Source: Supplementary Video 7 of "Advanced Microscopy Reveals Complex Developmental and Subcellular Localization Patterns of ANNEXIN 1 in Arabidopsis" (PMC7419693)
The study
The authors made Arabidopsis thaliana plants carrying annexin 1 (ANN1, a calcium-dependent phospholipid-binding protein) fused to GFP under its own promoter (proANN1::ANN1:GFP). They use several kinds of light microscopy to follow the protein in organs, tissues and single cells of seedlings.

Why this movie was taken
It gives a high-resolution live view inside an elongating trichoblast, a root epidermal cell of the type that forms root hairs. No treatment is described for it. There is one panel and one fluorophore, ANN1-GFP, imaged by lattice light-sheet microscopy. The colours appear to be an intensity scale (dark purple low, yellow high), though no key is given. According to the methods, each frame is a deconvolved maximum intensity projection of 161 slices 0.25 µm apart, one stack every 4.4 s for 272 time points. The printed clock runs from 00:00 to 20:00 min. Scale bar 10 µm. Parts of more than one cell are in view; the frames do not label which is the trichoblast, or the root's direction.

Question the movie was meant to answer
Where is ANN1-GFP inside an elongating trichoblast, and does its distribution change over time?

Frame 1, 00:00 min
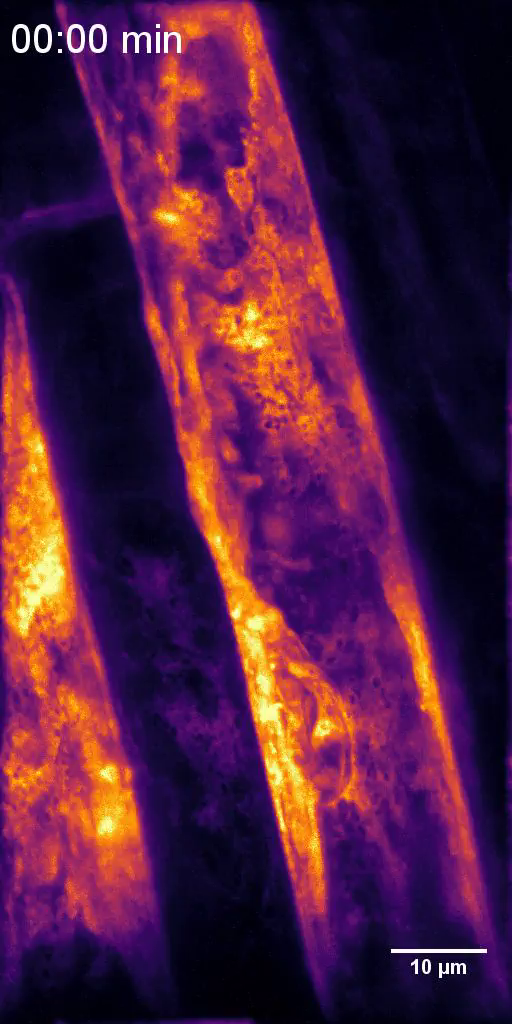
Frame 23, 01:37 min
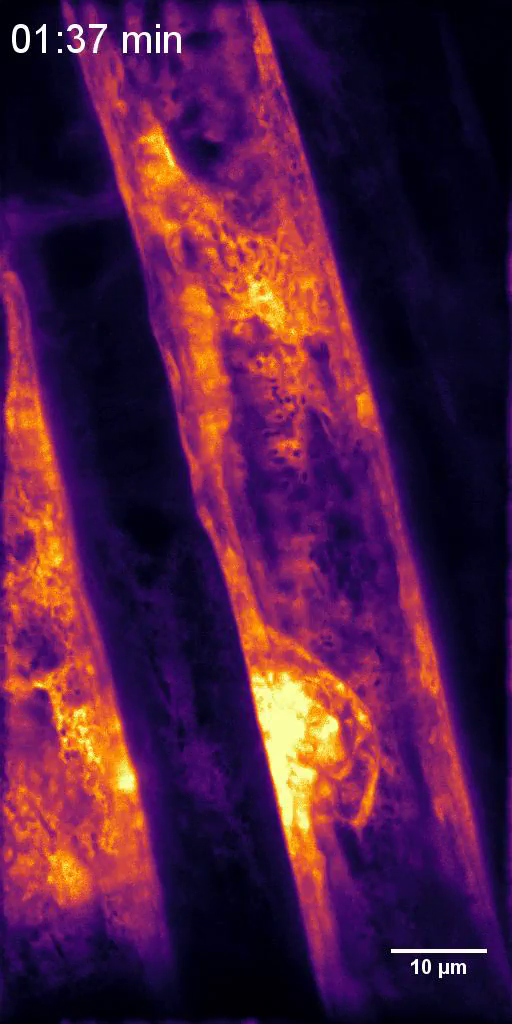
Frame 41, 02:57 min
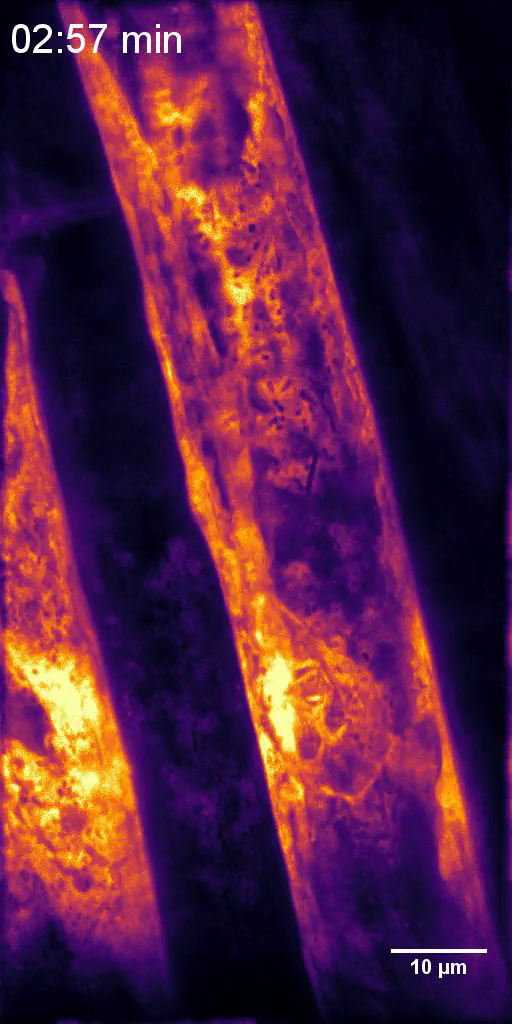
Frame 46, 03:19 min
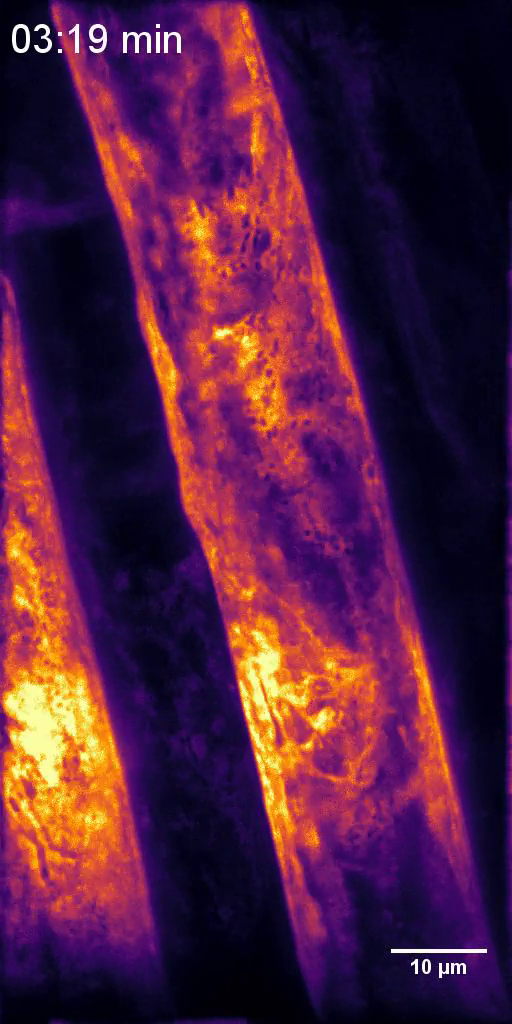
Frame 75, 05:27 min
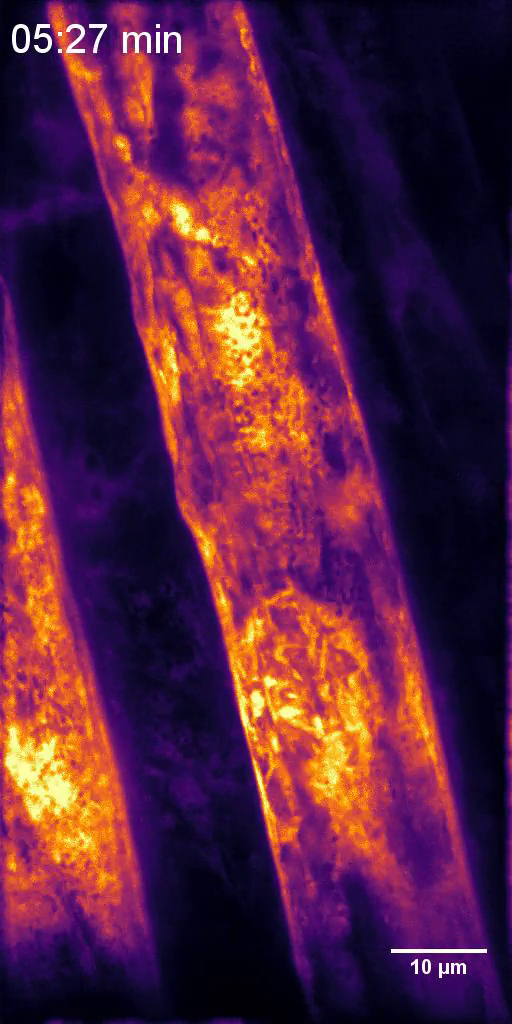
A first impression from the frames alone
A 12–17 µm looped body migrates slowly, reverses, and does not follow the local streaming. Seen: the looped body shifts toward the upper cell by 04:30, rests, then moves roughly 25 µm the other way between about 08:30 and 15:30. That is a few µm per minute, more than ten times slower than the packets around it. Its departure follows flow down the flank wall at 07:36–08:25, but it does not return when that wall later carries cytoplasm the other way (about 17–19 min). So drag by the bulk flow cannot be the whole explanation. Established: nuclei in root epidermal cells move on actin and take set positions before hair initiation. Inference: this may be a nucleus in a cytoplasmic basket, or a knot of vacuolar folds, with its own transport or anchoring.

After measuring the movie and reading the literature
Probable nucleus reverses, then migrates down cell
In the one young Arabidopsis root cell filmed, the body the authors label as the nucleus drifts about 10 µm one way, rests, then travels about 24 µm the other way at 3–4 µm per minute; what moves it was not tested.

Half of the claim fails and is stated first: this movie does not show that the looped body ignores local streaming. Net left-flank flow is slightly upward in its upward run, downward in its downward run, and upward after it stops; r=0.63 over 24 overlapping windows, circular-shift p about 0.09. Other strips do not correlate (0.13, -0.30; 0.06 beside the flank). Drag, or a shared actin–myosin drive, stays open.

The motion itself is real in the one cell filmed (1 of 1). In straightened, wall-corrected views an outline 17–20 µm long persists while its internal loops change, and kymographs show a continuous slow envelope. Pole positions read once by eye give 5.9 µm upward from frame 24 to 48, 10.2 µm by frame 88, a rest to about frame 120, and 23.6 µm downward by frame 196, at 3.4 and 4.0 µm/min. A sheared-kymograph test agrees in sign and size in the 6 of 21 windows that clearly beat its null, but reads zero in two windows inside the downward run, and one control window moved with the body near frame 48. Two other automatic trackers gave no independent support. Drift of at most about 2 µm cannot produce these runs.

The body is much slower than the fast packets: about 0.06 µm/s against 1.3–2.4 µm/s at the upper percentiles, though only about 7 times slower than the median left-flank patch.

The source paper names it. Figure 7D–E labels this body as the nucleus, and the text cites this video for a nucleus migrating to the basal pole before bulge formation. There is no nuclear marker here, so identity is inferred (about 88%). Vacuolar folds remain possible, and single slices are not available.

No other movie can test it: Video 8 lasts 19 s and Video 4 is too slow and coarse.

Downward, actin-dependent nuclear migration in hair precursor cells is published at 15-min sampling, with arrival at the hair site after bulging; back-and-forth nuclear movement is known in mature root hairs. What remains is a modest addition: in one trichoblast, an opposite excursion and a pause before the run the authors describe. Its cause is untested. A nuclear marker with actin and myosin perturbation, at this frame rate in several cells, would decide it.

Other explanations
1. Vacuolar/tonoplast folds or a cytoplasmic pocket between vacuoles, about 10%. For: changing loops, dark channels at f138–196. Against: closed outline of stable size, the authors' label.

2. Drag by net flank flow, or one shared actin–myosin drive for both, as main cause, about 45% together. For: left-flank signs match both runs (-0.08, +0.33, +0.17 µm/s) and reverse on stopping (-0.18); r=0.63, 0.49 in the earlier version. Against: p about 0.09; first-run flow is weak; right flank r=0.13 and right side -0.30; the strip beside the flank r=0.06, with net -0.07 µm/s during f175–215 while the body moved down. The first reader's non-return argument is weak: the body is then dim at the lower field edge, perhaps lodged.

3. Different loops drawn at different times, under 5%. Against: persistent outline and continuous kymograph ridges. Single slices, the decisive test, are not available.

4. Drift or growth, under 2%.

5. Lost contrast at the lower edge could hide a later return after f215; it does not affect the measured runs.

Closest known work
Nearest: PMC7419693 (source; relevant passages and Figure 7 opened). Same cell and body, called the nucleus, migrating to the basal pole. Left as new: the opposite excursion, the rest, and the speeds, in one cell.

PMC13596882 (opened): H2B-marked nuclei in Arabidopsis hair precursor cells move inward, then downward (actin-dependent), then laterally; sampled every 15 min. It found nuclei reached the hair site after bulge formation (n=100) and that the second step needs initiation. That sits awkwardly with reading this run as the pre-bulge directed step, as the source does. No minute-scale excursion or flow comparison in the passages read.

PMC13200780 (opened by keyword): elongated trichoblast nuclei; nuclei of mature root hairs move back and forth, with WIP/WIT and myosin XI-i needed for mobility. Same kind of reversal, later stage.

PMC3982112 (opened by keyword): review; root-hair nuclear movement is actin-mediated.

Tamura et al. 2013 was seen only through citations, not read.

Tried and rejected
Wall-contour axial drift: erratic, unusable. Right-background registration: poor correlations, with apparent shifts up to 29 px, not used; the cross-wall match was at its sideways search limit in many bins, so only its axial value is used. Block matching: medians follow the body's direction (-2.8 at f20–60, +2.2 at f175–215) but the summed control travel was almost as large. Dynamic-programming edge tracker: score 0.183 against null 0.178–0.188, rejected. First flow maps biased to zero by static texture; second had a search limit near the fastest flows. Wider search recovered an imposed 40 px exactly, but its f215–271 right-side value (+0.65) may include mismatches and is not used.

